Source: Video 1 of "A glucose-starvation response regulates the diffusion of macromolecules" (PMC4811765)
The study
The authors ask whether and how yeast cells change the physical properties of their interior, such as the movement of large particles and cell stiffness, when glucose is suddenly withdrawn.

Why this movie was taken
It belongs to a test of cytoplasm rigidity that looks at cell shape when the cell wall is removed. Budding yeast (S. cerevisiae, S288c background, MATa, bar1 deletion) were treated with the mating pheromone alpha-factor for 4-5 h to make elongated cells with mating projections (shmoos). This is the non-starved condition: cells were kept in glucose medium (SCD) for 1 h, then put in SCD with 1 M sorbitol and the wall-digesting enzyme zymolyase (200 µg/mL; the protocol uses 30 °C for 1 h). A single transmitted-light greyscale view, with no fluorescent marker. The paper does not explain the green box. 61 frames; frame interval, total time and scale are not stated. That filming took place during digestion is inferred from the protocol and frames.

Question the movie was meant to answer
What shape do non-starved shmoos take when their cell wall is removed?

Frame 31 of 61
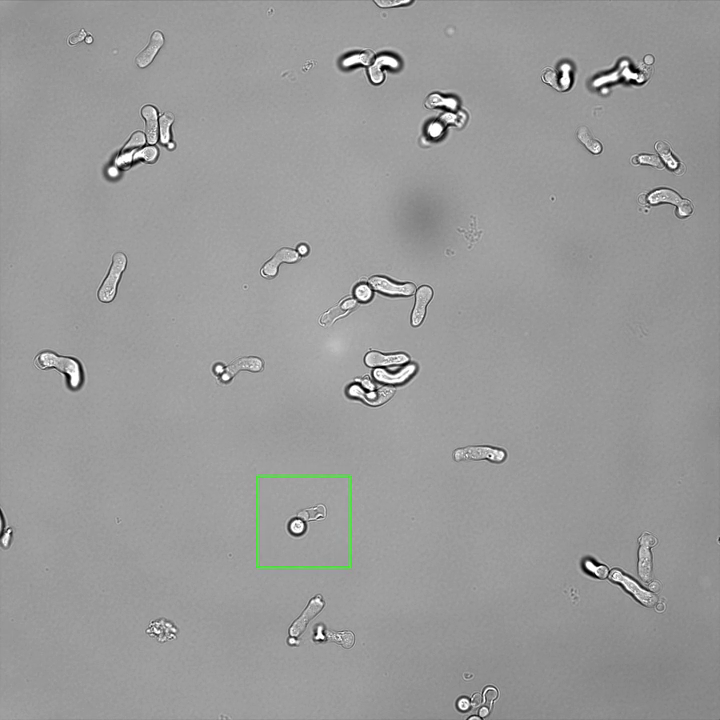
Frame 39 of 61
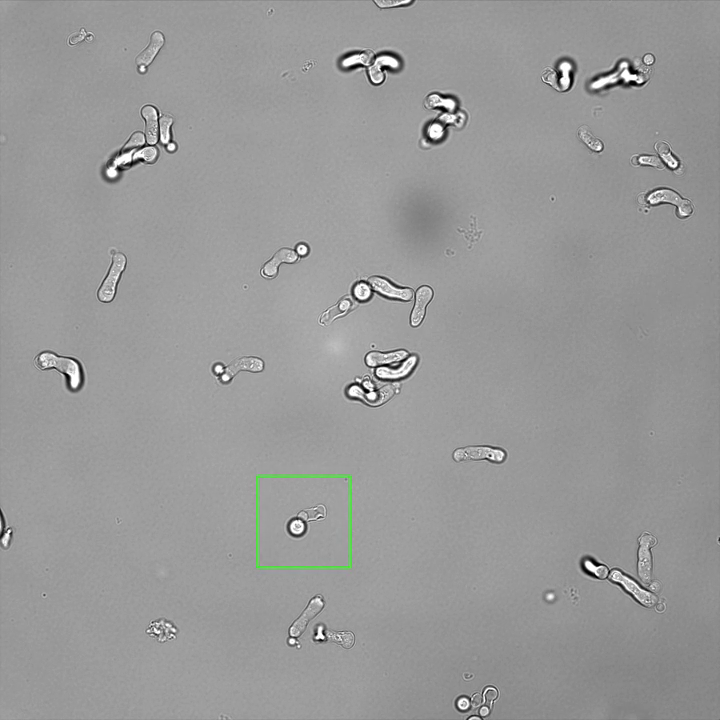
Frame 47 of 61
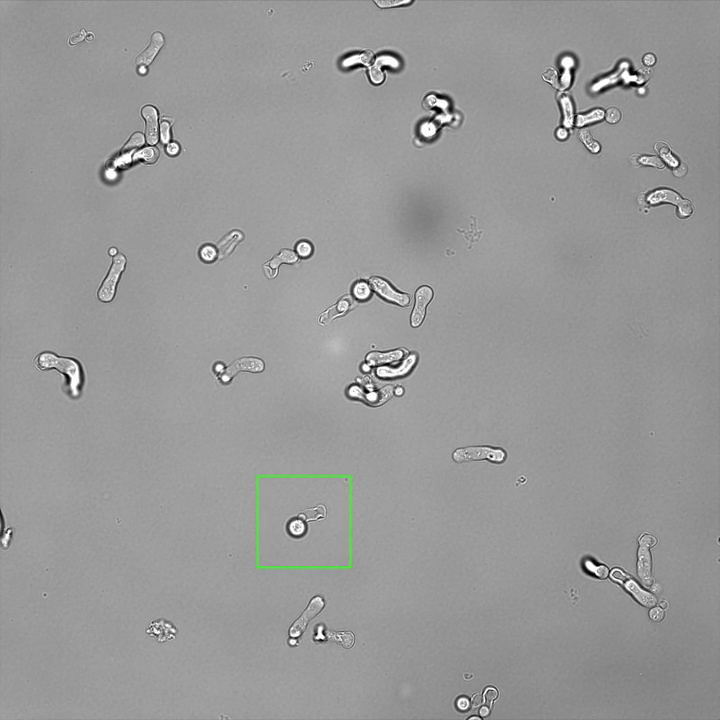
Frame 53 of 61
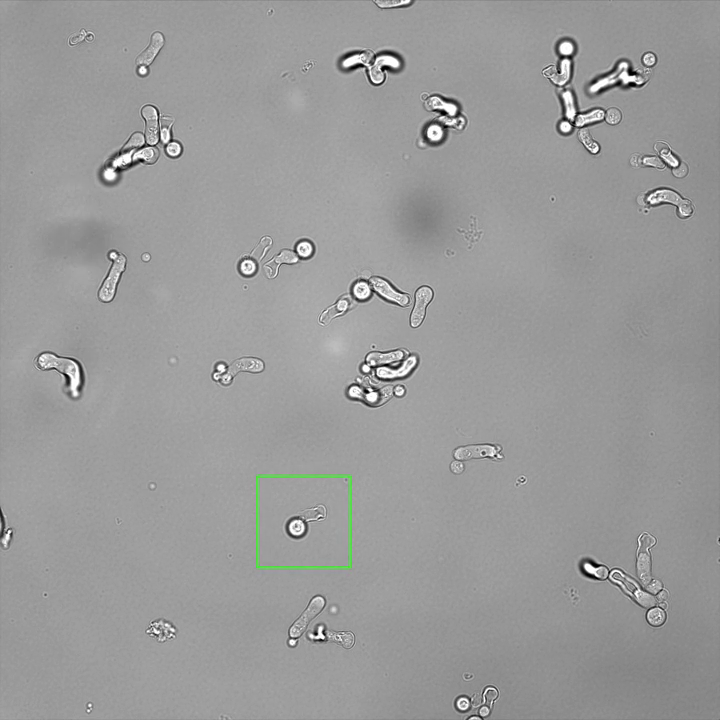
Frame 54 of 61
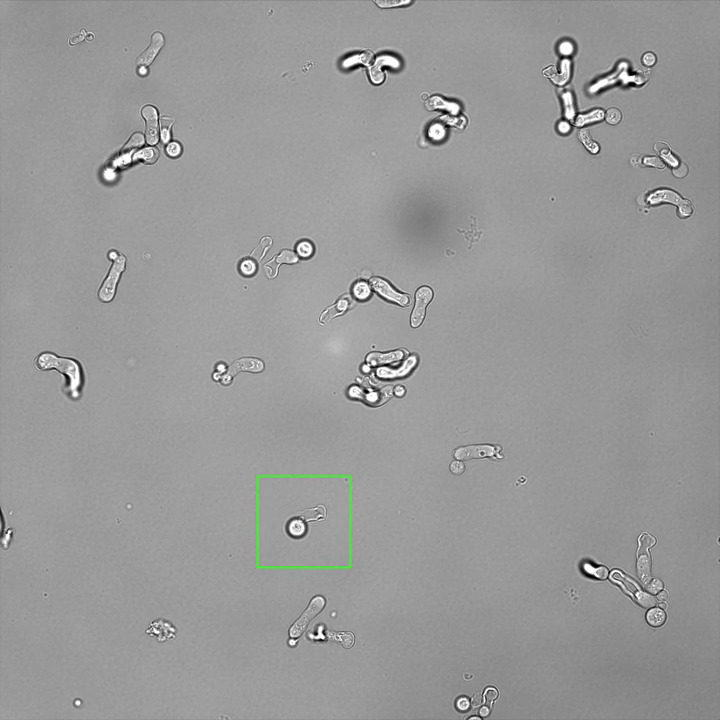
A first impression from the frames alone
A shmoo seems to shrink and coarsen with no visible sphere, and stays elongated. This cell is a smooth two-lobed shmoo until about frame 31. By about frame 33 it looks narrower and more granular, with a weaker edge at one lobe. It stays long to the end with no clear extruded sphere. The notes do not follow it. It could be contents pulling off the wall without a gap, sudden lysis leaving granular residue, or a local stiff or dead interior. It is a possible exception to rounding in glucose, and it resembles the withdrawn but elongated contents described for starved cells. Tilt or focus change is the main alternative, and a group landing beside it at frame 42 confuses the later frames.

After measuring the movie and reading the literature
One yeast cell shifts and stays long
During wall digestion one glucose-fed, pheromone-treated yeast cell abruptly shifts, looks grainier and stays long without a clear sphere, but by eye 11 of 18 cells in the same film also still have long bodies at the end, so it is ordinary and its cause (slight opening or mere tilting) is unresolved.

What cannot be decided comes first. Whether this cell's wall opened, whether its membrane leaked and whether it died need a membrane marker, an impermeant dye and z-stacks. None exists for this movie.

The movie shows pheromone-elongated yeast in glucose losing their walls to an enzyme. The flagged cell, one of one examined for this event, changes abruptly between frames 29 and 30 while debris and other cells do not change unusually in that step. A global focus shift is excluded. The cell then moves sideways by about 4 pixels, looks coarser, and by eye shows a pale outline at one lobe and a small pale cap at the opposite tip. It is still long at the end.

Several checks went against the stronger reading. Scanning width along the whole axis, so that movement matters less, reduces the upper-lobe narrowing to about 5-10% and removes it from the lower lobe; my first fixed lines had overstated it. Sudden one-frame changes are common: 7 of 14 other boxed regions have jumps of similar or greater size. The brightening beyond the tip also occurs at a control tip without a visible bleb. A faint disc beside the cell is not above background. Granularity partly follows tilt.

Staying long is also common here. Of 18 cells I could score by eye at frame 61, 6 were rounded with largely emptied walls, 1 was half out and 11 still had a long body, mostly with a bead, bleb or pale sphere. The count is unblinded, by one scorer, and leaves out clumps. It describes this film only.

I put a slight opening with tilt at about 45%, supported by the cap seen by eye and by one neighbour that opens at a tip, makes a small bleb and stays long. Tilt alone is almost as likely, about 40%. Complete lysis fits less well because the body remains refractile. A stiff interior, as proposed for starved cells, is about 5%: starved cells do withdraw from one wall end while long (2 of 2 viewed closely), but here wall removal is not shown.

The source states that fed cells formed spheres and starved ones about four-fold fewer, and its Fig. 6C pictures an elongated fed cell. PMC4850707 describes elongated contents slipping from the wall in acidified or energy-depleted fission yeast. What remains new is a single undescribed cell, of low interest.

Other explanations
1. Tilt or local refocus of an unopened cell (about 40%). For: 4 px sideways movement; dark-edge contrast and granularity return towards frame 1-14 values; lower-lobe width unchanged; rim brightening also occurs at a control tip. Against: upper-lobe maximum narrows 5-10% and a pale outline and cap are visible.
2. Full lysis with granular residue (about 10%). For: dark granules. Against: body stays refractile and dark-edged to frame 61, while emptied walls here are transparent. No dye.
3. Stiff, starved-like interior in glucose (about 5%). For: Video 2 cells withdraw from one end and stay long. Against: wall removal in this cell is not shown, so rounding was never tested.

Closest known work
PMC4811765 (source, opened): same assay; starved shmoos stay elongated and a non-starved elongated cell is pictured. Different: incomplete rounding in glucose is not discussed in the passages read.
PMC4850707 (opened by keyword), nearest independent paper: acidified or energy-depleted fission yeast slip out of a wall sheath without changing shape. Same: elongated contents leaving the wall. Different: S. pombe, low pH or energy loss, wall removal established.
PMC3240611 and PMC5043577: abstracts only, not opened; no matching event in the abstracts.
Left as new: only one undescribed fed cell that shifts and stays long; no new mechanism.

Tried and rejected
Global focus, drift or splice rejected. Fixed-line widths overstated narrowing because the cell moved; replaced by an axial scan. Two control lines in a check (ctr_low, horiz_mid) were misplaced or unstable and ctr_up drifted from 14.8 to 17.0 px; most control lines in a check were misplaced. The tip-rim measure failed its control. The disc test was negative. The claim that the jump is unusual was rejected. Crops in checks missed or cut the cell. Five searches found no report of incomplete rounding of fed shmoos.

